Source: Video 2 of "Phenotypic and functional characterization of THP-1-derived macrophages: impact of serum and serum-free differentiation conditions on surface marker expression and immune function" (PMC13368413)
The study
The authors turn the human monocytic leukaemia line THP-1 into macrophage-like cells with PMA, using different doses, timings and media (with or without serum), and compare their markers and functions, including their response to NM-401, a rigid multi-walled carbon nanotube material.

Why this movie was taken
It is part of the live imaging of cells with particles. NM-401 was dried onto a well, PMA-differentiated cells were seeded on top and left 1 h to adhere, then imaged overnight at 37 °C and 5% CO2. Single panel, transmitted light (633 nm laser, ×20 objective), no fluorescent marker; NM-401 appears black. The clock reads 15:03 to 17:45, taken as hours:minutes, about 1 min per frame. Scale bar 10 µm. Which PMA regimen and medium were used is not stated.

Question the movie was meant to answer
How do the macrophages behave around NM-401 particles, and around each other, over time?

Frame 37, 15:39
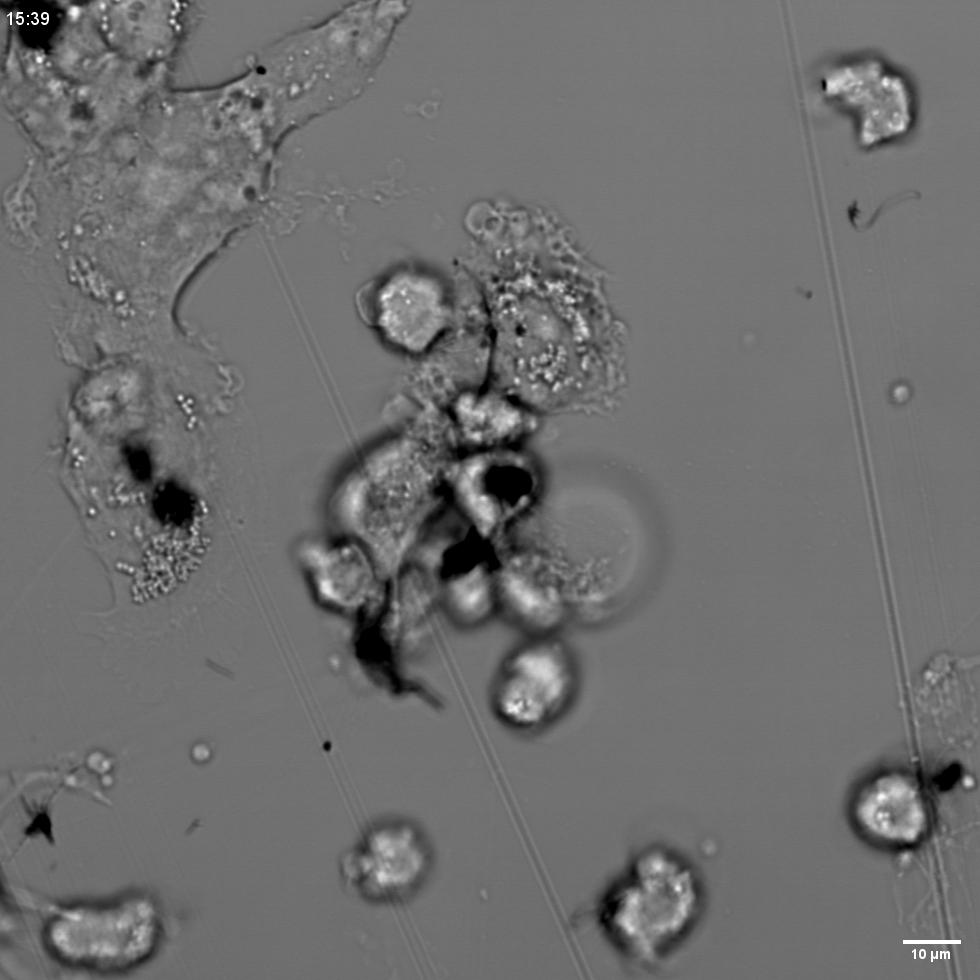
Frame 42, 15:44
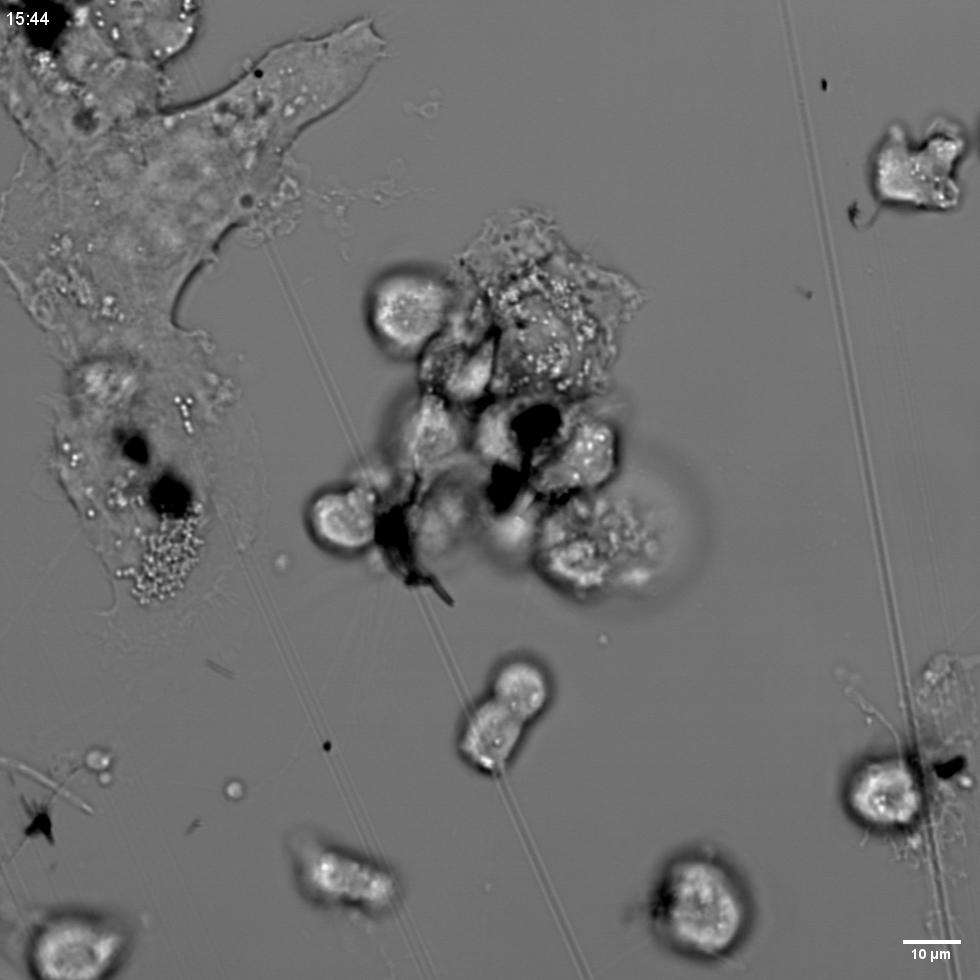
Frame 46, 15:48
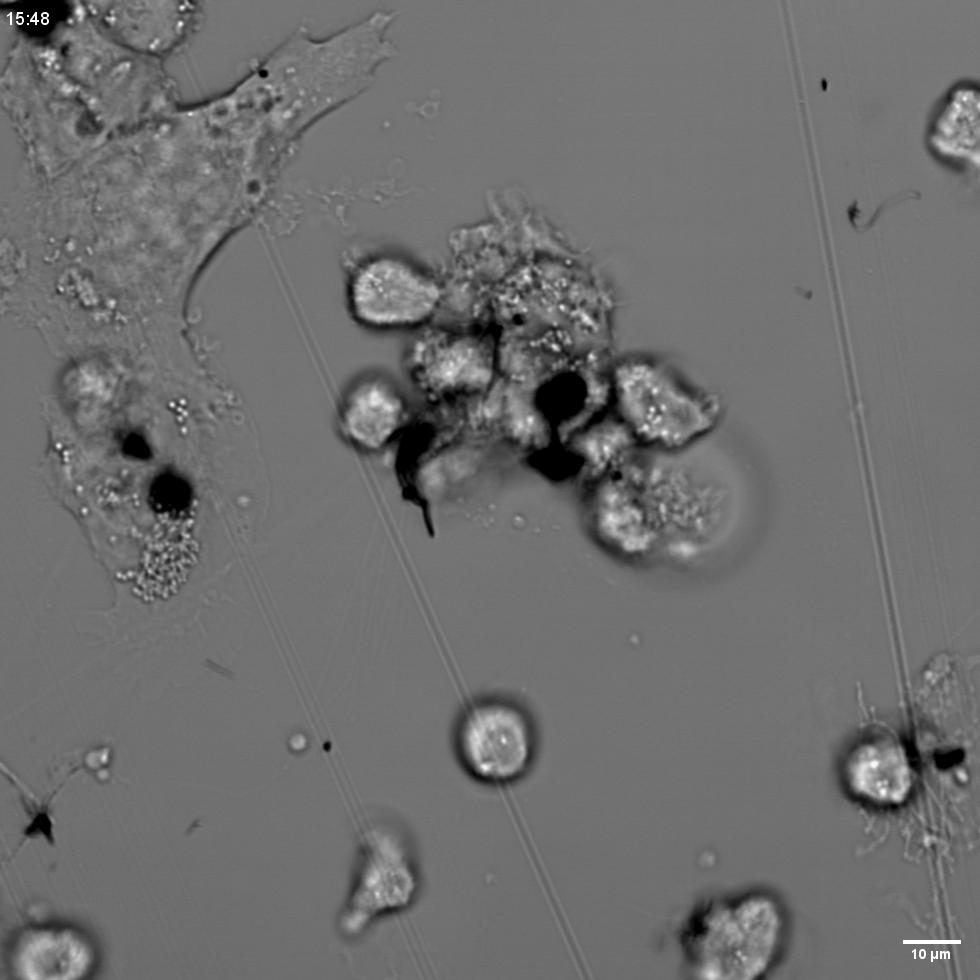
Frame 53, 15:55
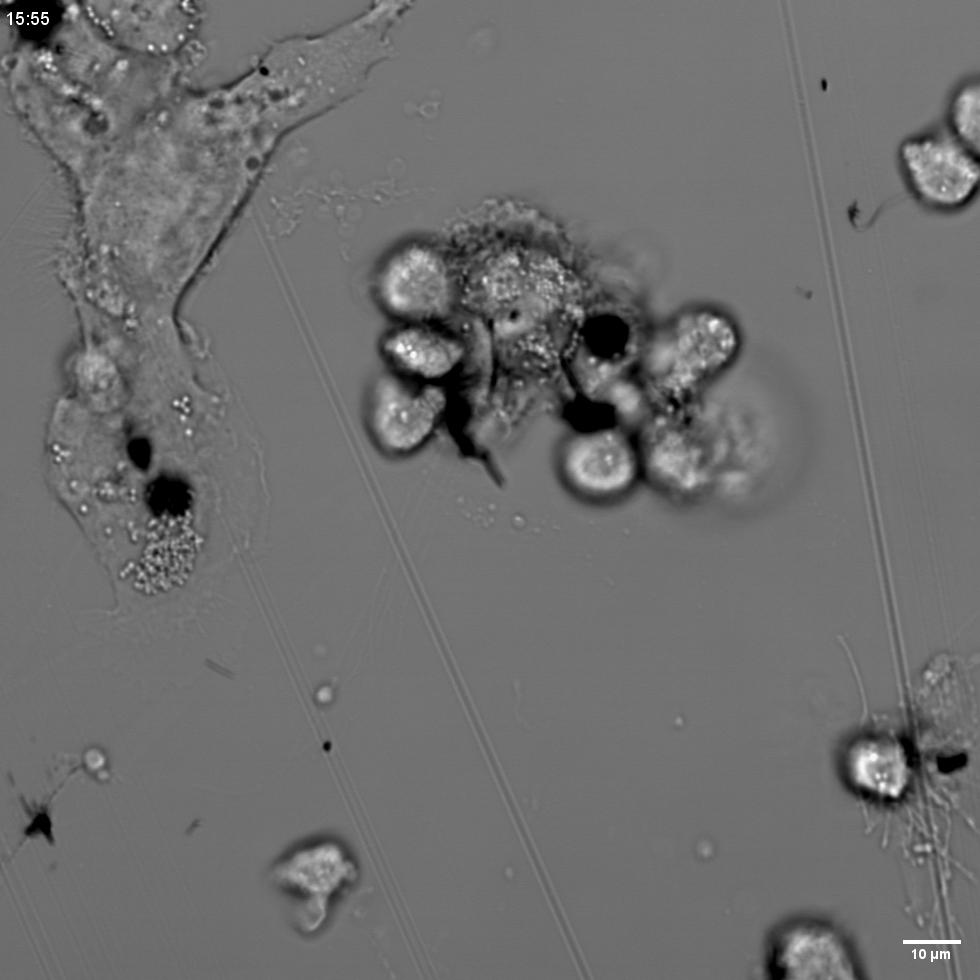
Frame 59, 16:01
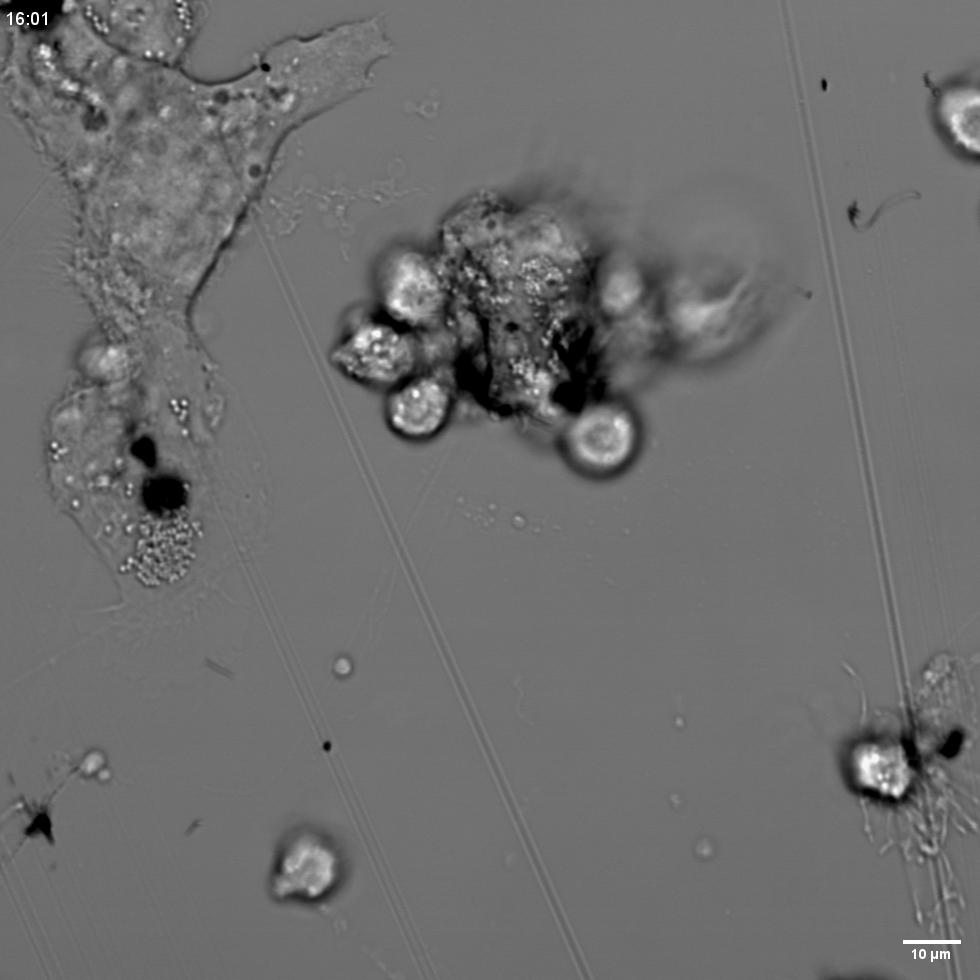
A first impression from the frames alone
Beaded fibres around a motionless, condensing, NM-401-bearing cell: beaded apoptopodia or migrasome-like fibres?. Seen: this cell hauls its agglomerate until about 15:40-15:50, then stays in one place for nearly two hours, becoming compact and very bright. Long thin processes fan out below it and carry discrete beads, clearest from about 16:10. The notes record that at least one process grew over glass the cell had not covered. Known: dying THP-1 monocytes can form long beads-on-a-string protrusions, and migrating cells can leave retraction fibres with vesicles called migrasomes. Inference: a cell that keeps its particle may be dying and dispersing vesicles along its fibres, so its retention would be a sign of toxicity rather than of capture.

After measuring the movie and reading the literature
Particle-hauling macrophage stalls, shrinks, and its fibres bead
In one film, one macrophage dragging a clump of carbon nanotubes stopped, put out thin moving threads, then shrank a little and went still while the threads became beaded, which looks like cell death, although no test for death was made and nothing shows that the nanotubes caused it.

No death marker and no particle-free movie exist here, and the event was seen in one cell. Of at least three particle-bearing cells followed singly in Video2, one did this; none was seen to do it in Video1. What follows concerns that cell only.

The macrophage enters the lower right at about 15:26 carrying a black NM-401 clump and moves at about 4 um/min. It then slows and stops beside a scratch. From 16:03 its core shifts about half a micrometre in 102 minutes, and from 16:15 its texture hardly changes (correlation 0.99-1.00 over five minutes); a small motile cell gives about zero. High contrast helps that figure, since fixed debris gives only about 0.8. Debris shows no drift. The outline shrinks by 22% in one measure; a second measure first swells, probably because it takes in fibres, and then falls.

The fibres are new: the glass was clean before. They appear while the cell slows, swing from frame to frame, then shorten and bead. Low-threshold blob counts climb from 3 to 14 between frames 41 and 57, with at most one on empty glass after frame 38; a stricter threshold rises later, to 5-7 after frame 100.

Origin is mixed. The lower fan lies almost wholly on the cell's own track, as retraction fibres should. One upper process shoots out at 15:41 over glass this cell had not covered, reaches about 15 um in three minutes, and ends as a shorter beaded stub. Retraction alone cannot explain that one.

Death without ballooning is the simplest account, at about 70%. It resembles beaded apoptopodia of THP-1 monocytes and of infected THP-1 macrophages, and the footprint of apoptotic cells. It does not fully match: no clear blebbing, no shed beads, and migration when fibres first formed. Migrasomes remain possible for the track fibres. Beading alone does not show a vesicle-dispersing programme, since thin membrane tubes can bead when support fails (inference).

The toxicity idea is the weakest part. Two other particle-bearing cells in the field stay active, one of which passes over the fibres at 17:06-17:24 and leaves the body in place. A heavily loaded cell in Video1 is active to the end, though another loaded cell there fades and its fate is unknown. NM-401 lowers macrophage viability elsewhere, so the idea is reasonable, not shown.

The paper prints this cell unmarked in Figure 8J and does not discuss it in the passages read. Annexin V and a caspase reporter, with particle-free wells, would settle it.

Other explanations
1. Ordinary retraction fibres that bead, including migrasomes, as the whole explanation of the fibres (about 25%; compatible with later death). For: lower fan 97-100% on the track, beads at tips and crossings, older static beaded residue just above. Against: the upper process grew on glass this cell had not covered, and beads rose as the cell stilled. No TSPAN4 label; untested.
2. Footprint of death from retraction of an apoptotic cell (about 25%, overlaps the best explanation). For: strands stay on the substrate. Against: defined in the absence of migration, whereas this cell was moving when fibres appeared.
3. Living cell stalled in frustrated phagocytosis (about 20%). For: agglomerate beside it throughout, no death dye. Against: unchanged internal texture (r 0.99-1.00), although high contrast inflates r.
4. Lytic ballooning death (about 5%). Against: it shrinks and stays bright.
5. Fan beads as pre-existing debris: excluded, glass clean at frame 24.
6. Drift or focus artefact: excluded for the stop and the fibres; may contribute to brightness and outline.
7. Phototoxicity or general culture death in place of NM-401: not excluded, no particle-free movie.

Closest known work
Nearest opened: PMC4490561, beaded apoptopodia of apoptotic THP-1 monocytes. Same: cell line, fast thin protrusions, about 1 um beads with a larger tip bead. Differs: no PMA differentiation described in the passages read, ultraviolet, anti-Fas or serum-free death, blebbing first, up to eight cell lengths, beads often shed.
PMC12817897 (opened): influenza-infected THP-1 macrophages, about 19% of dead cells with beaded apoptopodia. Same: macrophage-differentiated, label-free time lapse. Differs: infection, filaments tens of um long.
PMC12528690 (opened): footprint of death. Same: substrate-bound remains that vesiculate. Differs: defined without migration, labelled.
PMC6669589 (opened): NM-401 lowers viability of mouse macrophages (IC50 about 10 ug/cm2 at 72 h); no single-cell fibres in the passages read.
PMC9950420 and PMC12998087: abstract openings only; migrasomes on retraction fibres, and macrophages bending long fibres.
Left as new: only the setting, one NM-401-carrying cell in which track fibres and a fresh process bead together after it stops.

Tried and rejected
Whole-patch registration before frame 45 failed because moving cells filled the patch; replaced with fixed debris. High-threshold bead counts are small (0-7) and rise later than the low-threshold counts; both are now reported, and ridge sums were dominated by the scratch. The first fibre/track script was faulty and was rerun; its pre-cell control still fired on 3459 px, so the overlaps are indicative. The second outline measure swelled to 452-473 um2 at frames 46-51, probably from fibres, and does not support steady shrinkage. A granular compact cell with no visible particle was tried as an immobile control: it shifts and has no beaded fan, but neighbours enter its box, so its correlation (-0.12 to 0.83) is not clean. Brightness alone was rejected as proof of condensation. Annexin, caspase, dye entry, TSPAN4 and particle-free comparison could not be tested.

